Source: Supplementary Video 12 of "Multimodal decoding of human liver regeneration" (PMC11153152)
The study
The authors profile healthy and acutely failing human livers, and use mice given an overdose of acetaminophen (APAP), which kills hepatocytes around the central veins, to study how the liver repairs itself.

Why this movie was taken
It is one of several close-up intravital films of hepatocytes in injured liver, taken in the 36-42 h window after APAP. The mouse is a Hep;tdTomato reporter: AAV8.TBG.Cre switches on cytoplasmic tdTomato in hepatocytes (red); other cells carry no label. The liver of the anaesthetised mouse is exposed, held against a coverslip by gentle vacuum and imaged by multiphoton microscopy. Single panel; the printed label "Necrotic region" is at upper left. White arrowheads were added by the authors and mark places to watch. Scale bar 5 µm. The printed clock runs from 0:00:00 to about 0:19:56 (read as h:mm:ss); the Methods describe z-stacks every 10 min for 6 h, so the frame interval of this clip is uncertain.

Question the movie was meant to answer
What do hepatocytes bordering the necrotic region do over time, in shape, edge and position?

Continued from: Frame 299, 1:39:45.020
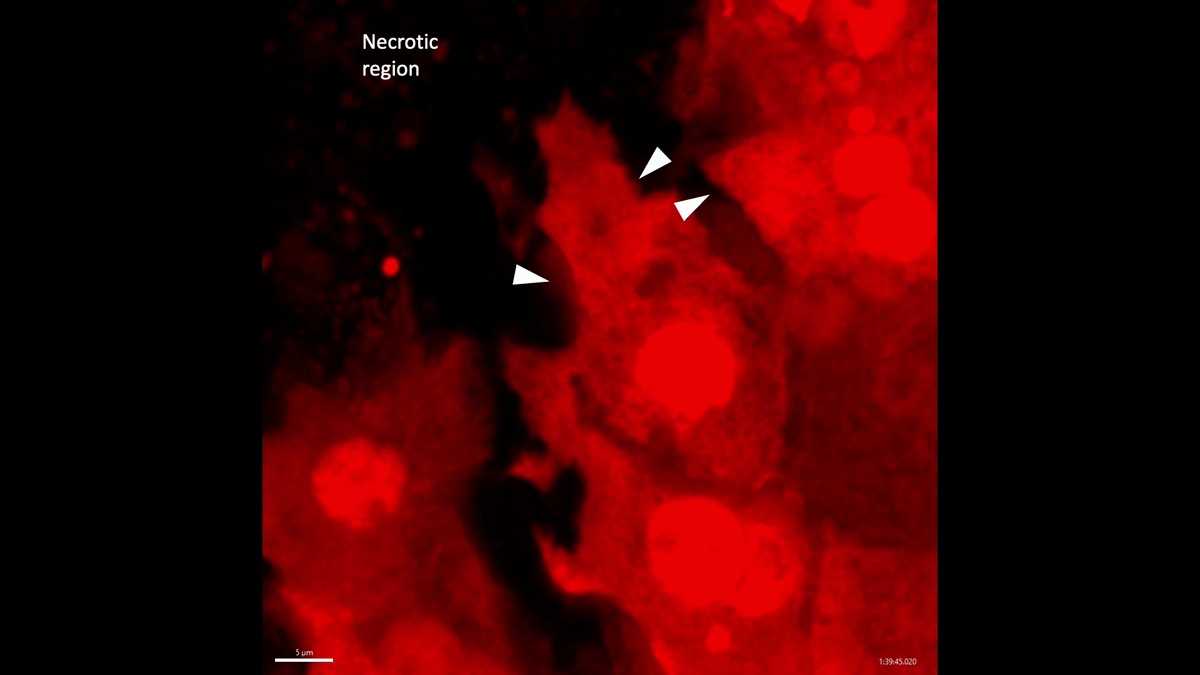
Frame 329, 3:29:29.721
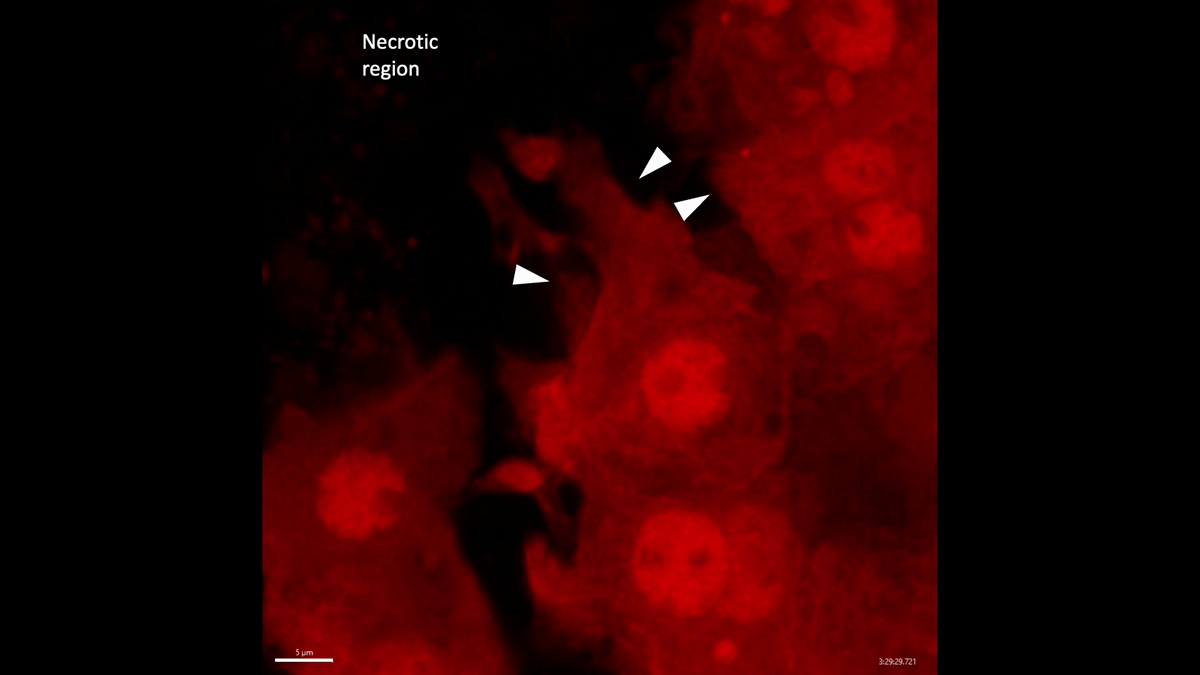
The edge hepatocyte reshapes around an anchored body in this replayed stretch, and the nuclei below argue against a large change of depth. The cell below keeps the same two dark spots, probably nucleoli, in its nucleus from about 2:10 to 3:29. Structures that small should leave view if the plane moved far, so drift in depth was probably modest there. Some of the flank's inward curve between 3:00 and 3:29 may therefore be real withdrawal of thick cytoplasm, perhaps actomyosin-driven, though local tilt remains possible.

At the tip, a lobe rounds into a knob about 4 µm wide between 2:20 and 2:40 and persists to 3:29, still joined to the cell by a dim bridge. Typical blebs expand in 10-30 s and retract within 1-2 min (PMC4632591), so a bent process fits better than a bleb or a pinched-off fragment. Allowing for drift, the tip recedes slightly or fades rather than entering the necrotic region. The process in the lower channel also becomes a lens-shaped piece with a thin connection by 3:29, so lasting contact there is uncertain. No nucleus condenses or divides.

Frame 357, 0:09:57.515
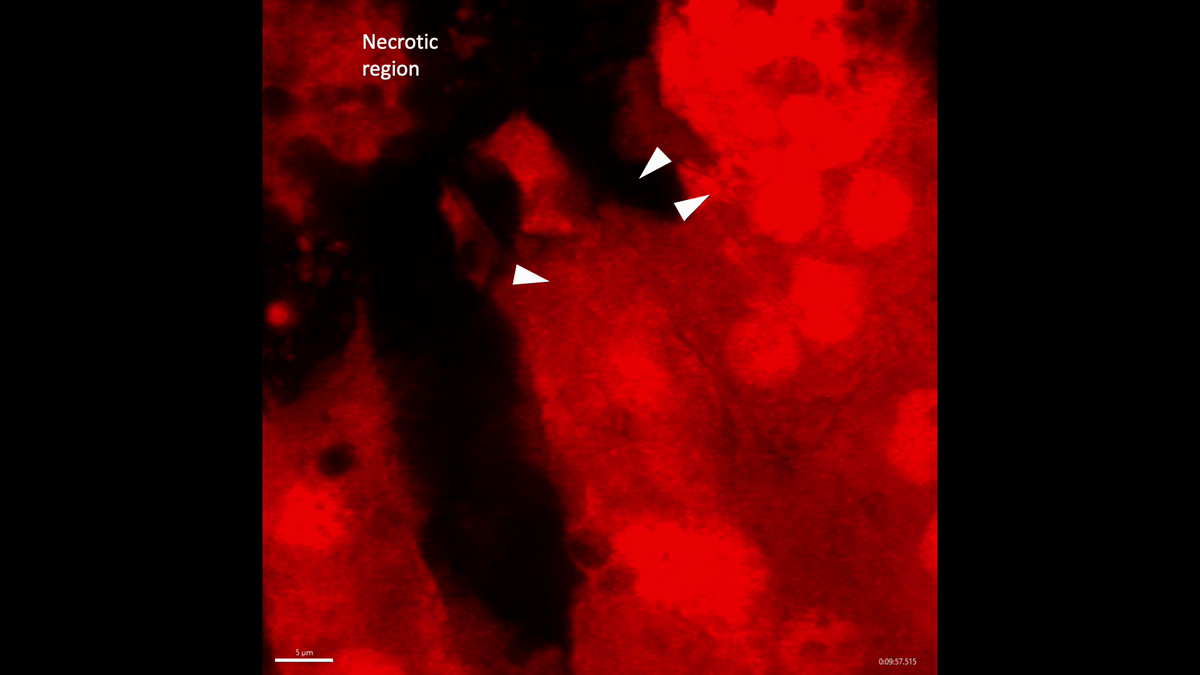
The edge hepatocyte softens its margin while its body stays anchored. This is the late stretch replayed, and the nucleoli again help to judge depth. The cell below keeps two dark nucleolar spots at nearly full contrast to 4:09, when the pointed process has already blunted and the flank has moved most of the way back out, so some of both changes is probably real. By 4:19-4:39 the spots have lost about half their contrast but are still in place, which suggests only a modest loss of focus. The lens-shaped process remains, its far end close to the hepatocyte opposite, but a junction cannot be confirmed.

The return to the early scene gives a net comparison I had passed over. The channel beside the edge cell is about 12 µm wide at 0:10 but only about 3-4 µm late on. Hepatocytes spreading from both sides could narrow it. However, a dim lobe in the channel at 0:00 is gone by 0:10, so sloping cells and a shifting plane may explain much of that. No nucleus condenses or divides.

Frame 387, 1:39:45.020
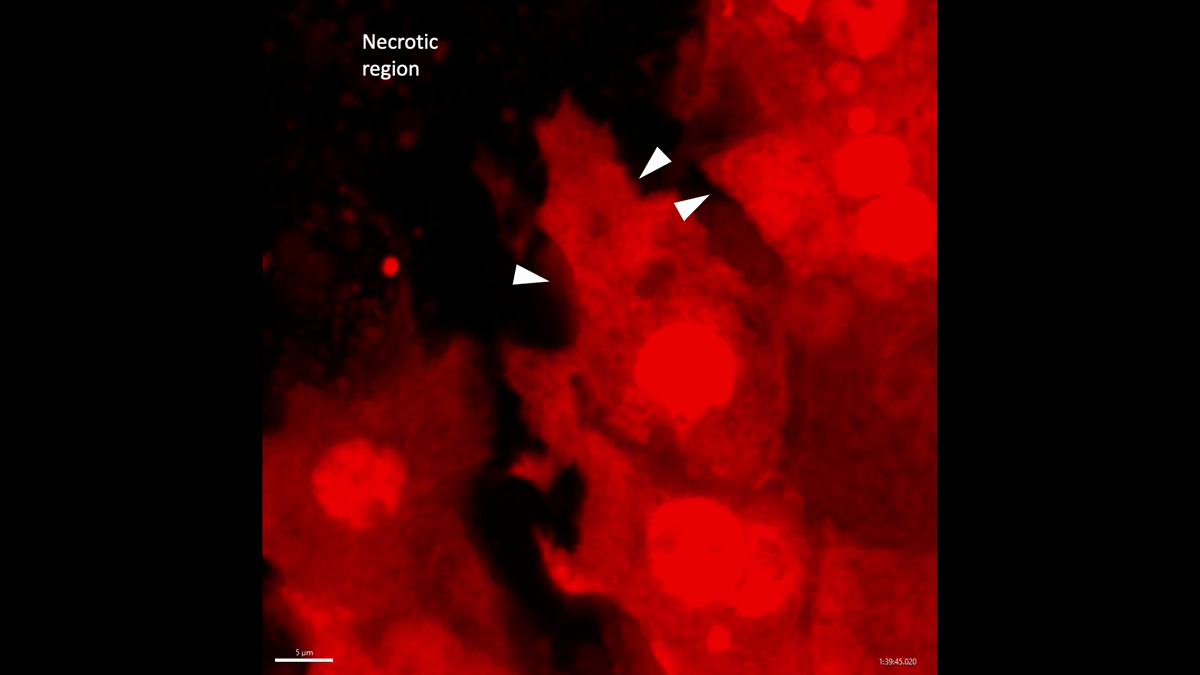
The edge hepatocyte starts no new behaviour: this is the early stretch replayed, and its toothed flank again approaches the neighbour mainly between 1:00 and 1:20, then nearly stops.

The necrotic region, which I had neglected, shows why. A large tdTomato-positive mass there persists to 0:20, is only a haze by 0:40 and is gone by 0:50, leaving fine granules. Only hepatocytes carry the reporter, so the granules are probably fragments of dead ones, free or inside unlabelled phagocytes. Phagocytes are unlikely to clear so large a mass in about twenty minutes; as the nuclei also sharpen then, a change of depth explains it better. The same shift could supply much of the edge cell's apparent early joining.

In the hepatocyte below, one broad bright mass resolves into two smooth, overlapping nuclei by 1:40. With no condensed chromatin or furrow seen, this fits a binucleate cell rather than a division.

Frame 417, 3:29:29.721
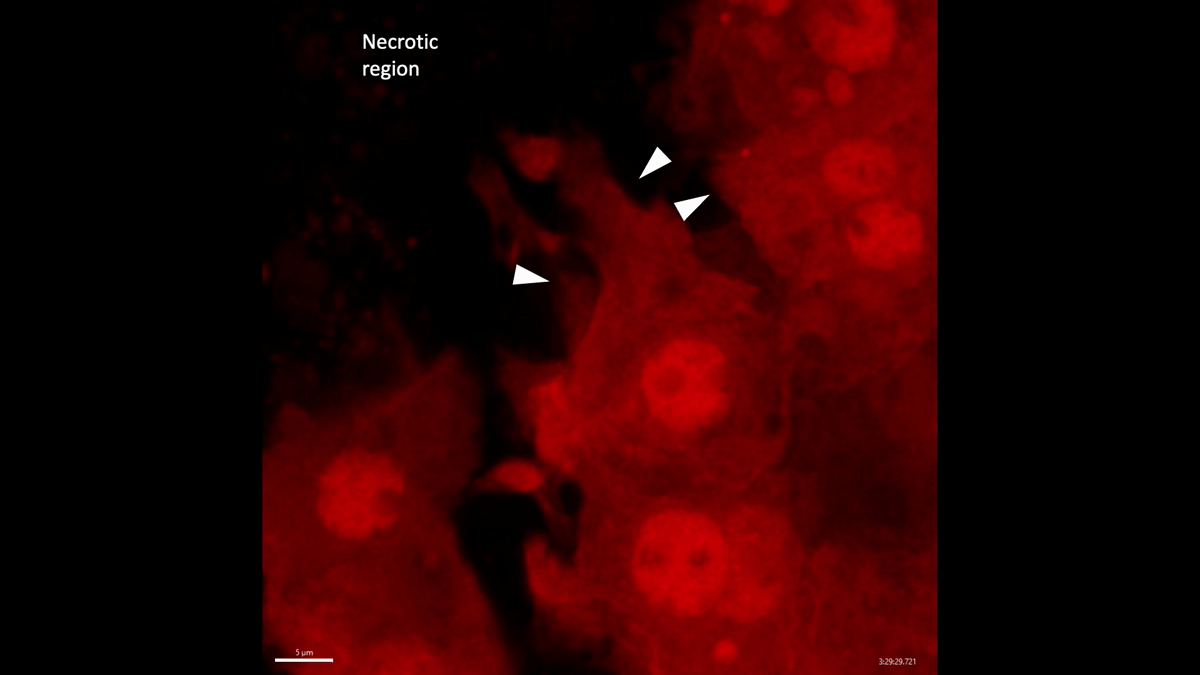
The edge hepatocyte again reshapes around an anchored body. This is the replayed stretch, so the new evidence comes from the lower channel. In its upper part both walls shift the same way, by roughly 1-1.5 µm relative to the nucleus opposite, as a tilted channel would when crossed by a sinking or rising optical plane. Farther down the change is one-sided: by 3:29 the hepatocyte below fills about 3-5 µm of former gap, while the margin opposite retreats by only about a micrometre. That stretch already held a dim veil of its cytoplasm, so a thin flap may have thickened or spread, although a tilted wall entering the plane remains possible. The opposite cell's nucleus stays in place, so it has not migrated.

The second nucleus of the binucleate cell also blurs, so depth did change somewhat. The pointed process toward the neighbour remains a candidate for real protrusion, probably actin-driven. It does not seal the border: the gap near the tip darkens and opens slightly. Nuclei stay round, with no division or death visible.

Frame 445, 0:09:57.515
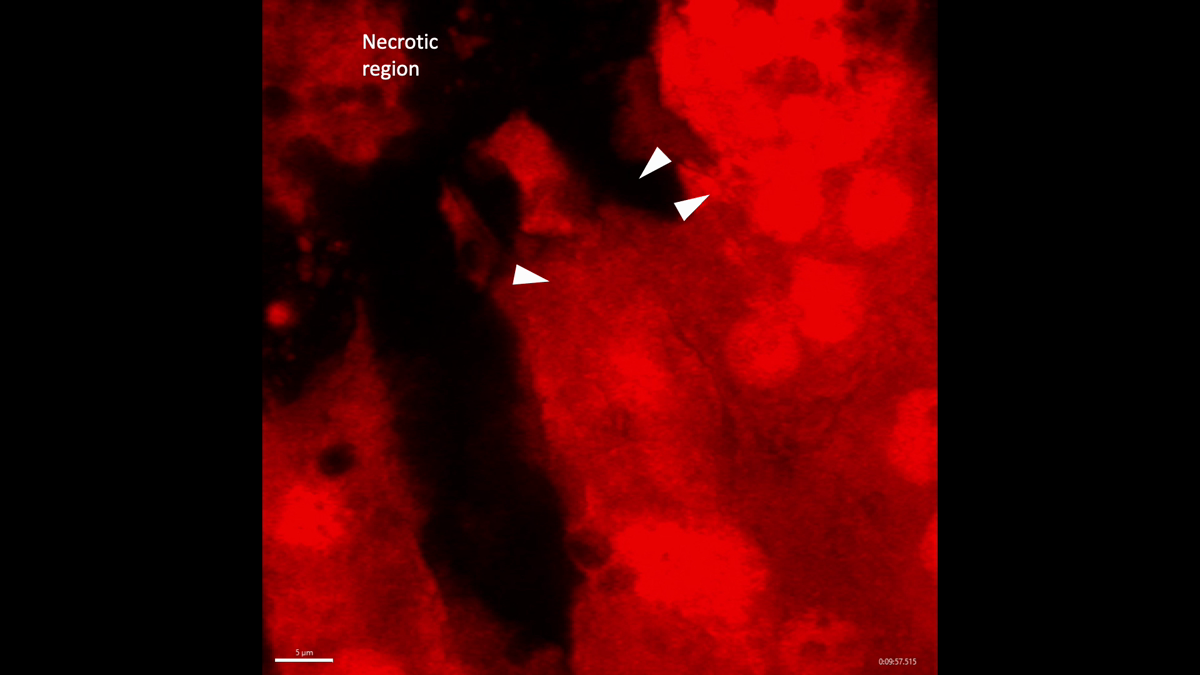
The edge hepatocyte keeps its body anchored while its cytoplasm nearly bridges the lower channel; this is the late stretch replayed, so I use it to recheck the dense lobe. Between 3:39 and 4:19 the lobe broadens over its dim veil, narrowing the closest gap to the hepatocyte opposite from about 3 to 1 µm, and then it nearly stalls. The opposite margin and the lens-shaped process hardly move, so local spreading or thickening of a thin flap is plausible alongside overlapping cytoplasm entering the plane. The notch in the opposite nucleus, perhaps a nucleolus, disappears by 4:19, so depth did change a little.

A dark hollow in the lobe at 4:39 could be a vacuole or a fold. The gap does not visibly seal, and no nucleus condenses or divides. The clock then restarts, so the wide channel is the early scene again, not retraction.

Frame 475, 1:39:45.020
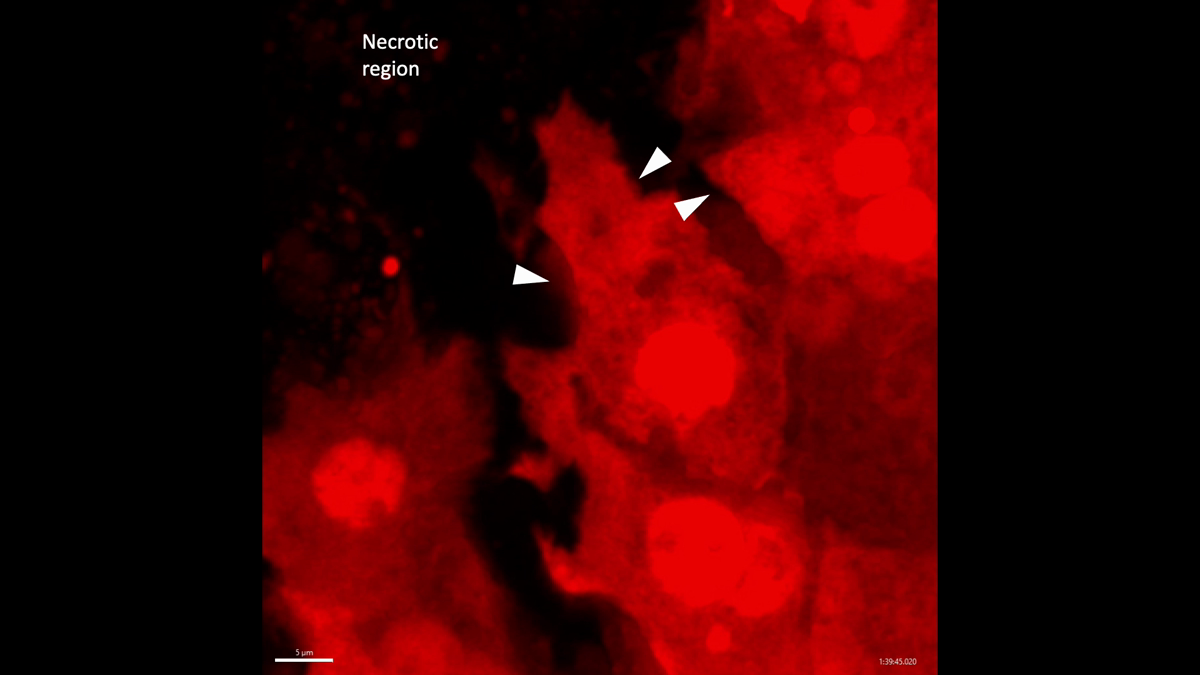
The edge hepatocyte starts no new behaviour, as this is the early stretch replayed: its toothed flank again nears the neighbour mainly between 1:00 and 1:20, then nearly stops. My notes dwelt on its free flank and neglected its attached side. There, a narrow unlabelled seam against the binucleate hepatocyte below becomes clear by 1:20 and persists to 1:40, with a slit about 1 µm wide at its channel end that shortens slightly. This could be a cell border with a bile canaliculus, or a cleft where the cells have partly separated; neither junctions nor canaliculi are labelled. Close apposition here would help explain why the cell body stays anchored while its margin changes.

In the necrotic region, a dense tdTomato-positive particle stays put from 1:20 to 1:40, moving no more than the tissue does. It is probably hepatocyte debris, either free or held by a stationary unlabelled phagocyte. I cannot link it to the similar particle seen before 0:20. No cell divides.

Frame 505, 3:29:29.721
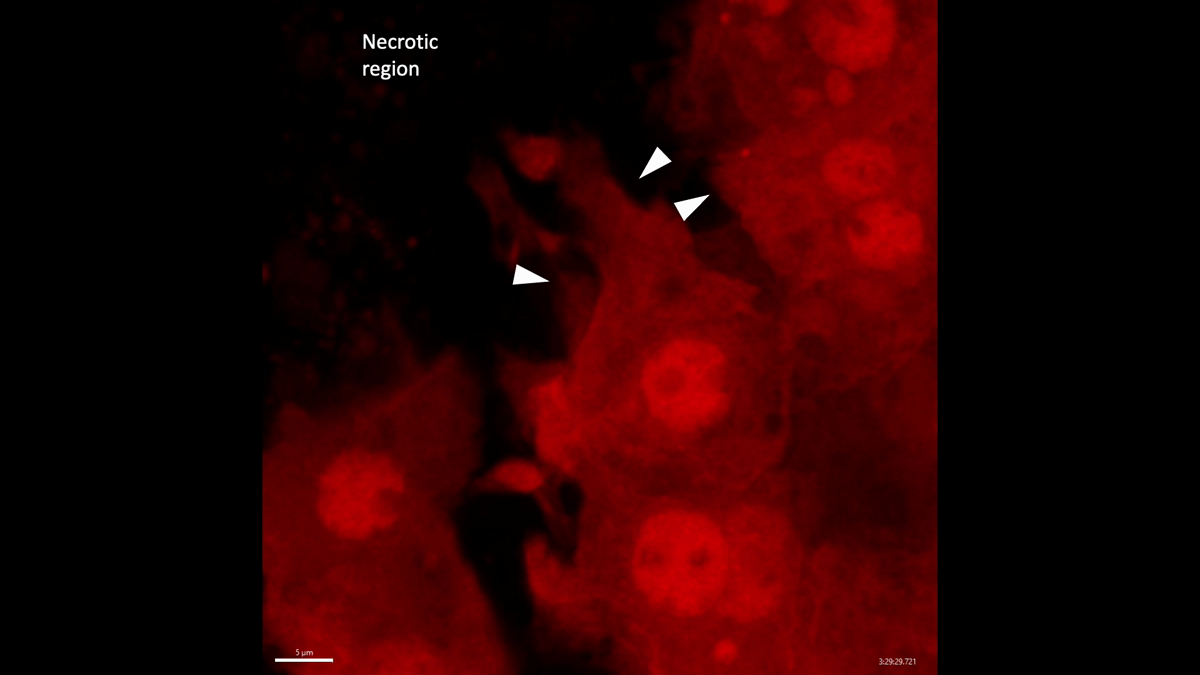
The edge hepatocyte remodels its free margin while its attached border stays put, in this replayed stretch. A thin tdTomato-denser rim facing the dim neighbour deeper in the sheet persists to 3:29, moving little more than the nucleus. That stability fits anchorage by cell-cell adhesion, although junctions are unlabelled. The border with the binucleate cell also remains as a faint arc, but the slit at its channel end shrinks to a short remnant by 2:40-3:00 and is gone by 3:20, when the dense lobe lies beside it. A shallow cleft that closed or left the plane therefore fits at least as well as a bile canaliculus.

In the necrotic region, the dense particle is still in place at 2:00 but gone by 2:10, while some fine granules around it remain. It may have been carried off, perhaps by an unlabelled phagocyte, or slipped out of the plane. The tip does not follow into this space. Nuclei stay round, with no division or death visible.

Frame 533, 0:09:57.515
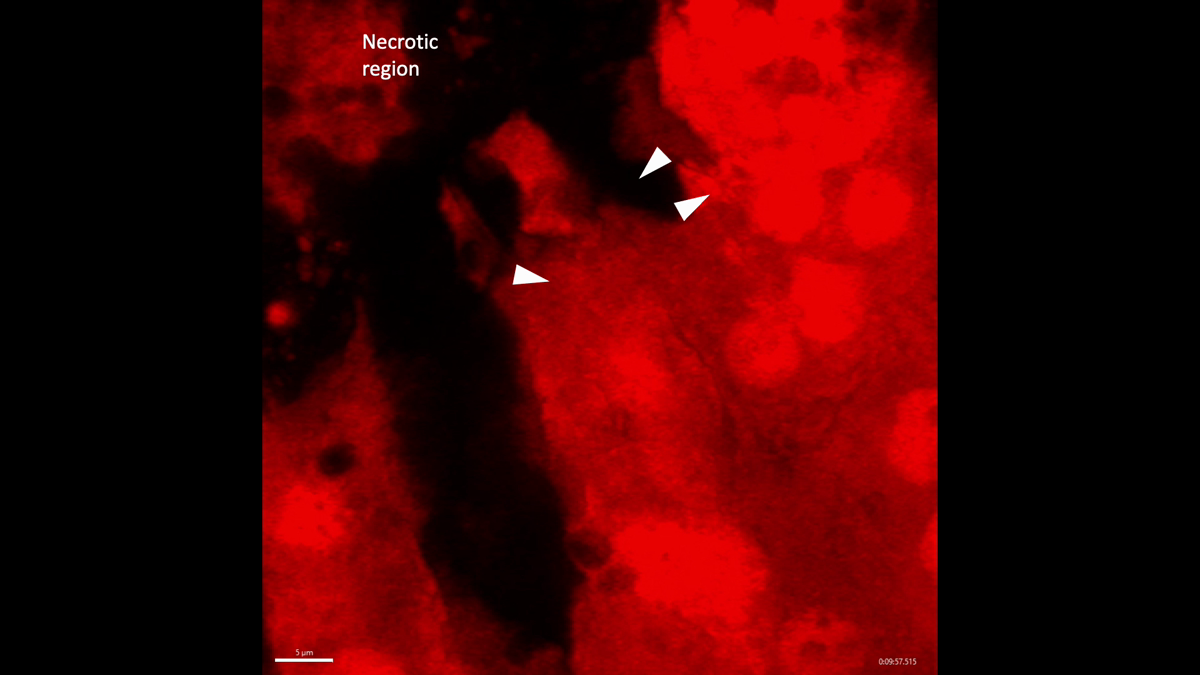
The edge hepatocyte keeps a forked tip toward the necrotic region instead of extending it. This is the late stretch replayed, so I use it to follow the thin strand I had neglected, which lies across the dark pocket from the knob. Its base already reaches the flank at 3:29 through a narrow bridge, and as the flank rounds outward by 3:59 the joined zone broadens. Nuclei are still crisp then, so the strand is probably a process of this cell, and some real flank spreading around its base is plausible; later blur means focus could add to it. The knob meanwhile flattens and becomes fainter than the strand, probably by bending or leaving the plane, but stays bridged to the cell.

The clock then restarts, so the wide channel is the early scene again. There a similar strand already sits at the flank with a pocket beside it. If it is the same structure, it has lasted over four hours in place, fitting a retained, anchored process better than drifting debris. Neither prong clearly advances. No nucleus condenses or divides.

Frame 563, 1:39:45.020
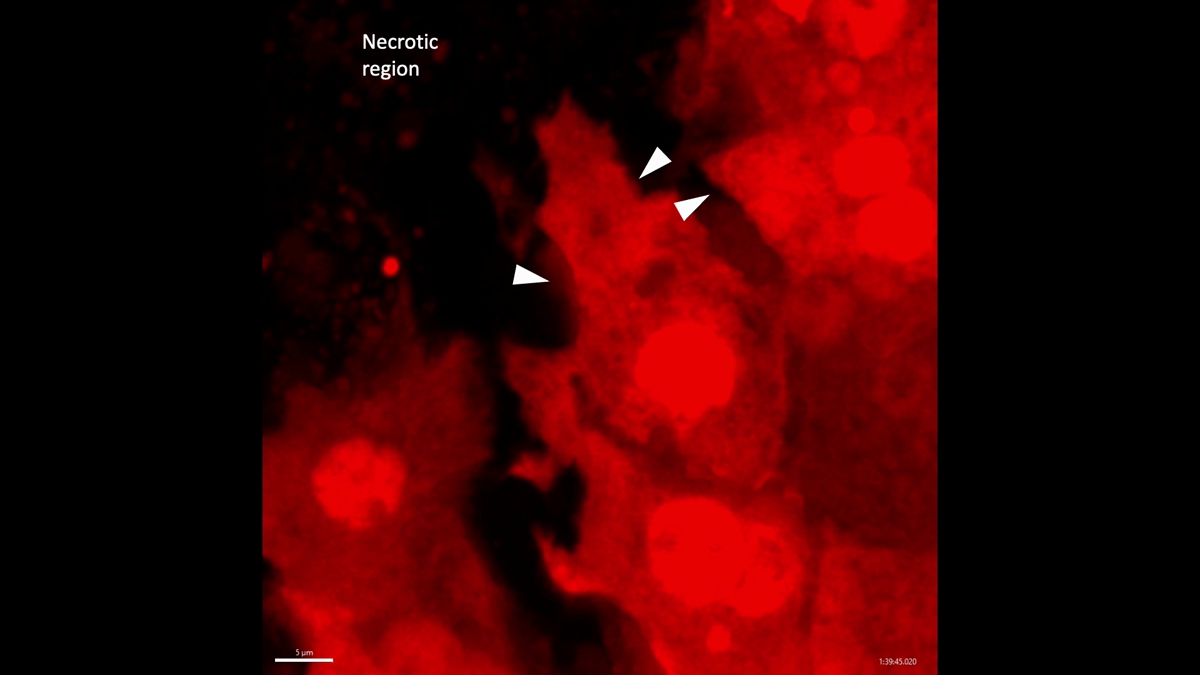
The edge hepatocyte begins no new behaviour in this replayed early stretch, but the timing shows how the channel beside it narrows. Nearly all the narrowing falls between 0:20 and 0:40, when a toothed lobe appears in the channel and the opposite hepatocyte's margin broadens: the closest approach drops from about 10 to 3 µm. The gap is then 2-3 µm at its narrowest until 1:40. Hepatocytes crawling toward each other would probably narrow it gradually, whereas here both walls change as nuclei sharpen across the sheet. My net comparison from about 12 to 3-4 µm therefore mostly reflects a change in depth rather than hours of spreading, although some real protrusion cannot be excluded.

The strand near the tip can be followed to 1:40, dimming and shifting roughly with the neighbouring tissue. That supports a retained process over freely drifting debris, but it does not extend into the necrotic region. No cell divides.

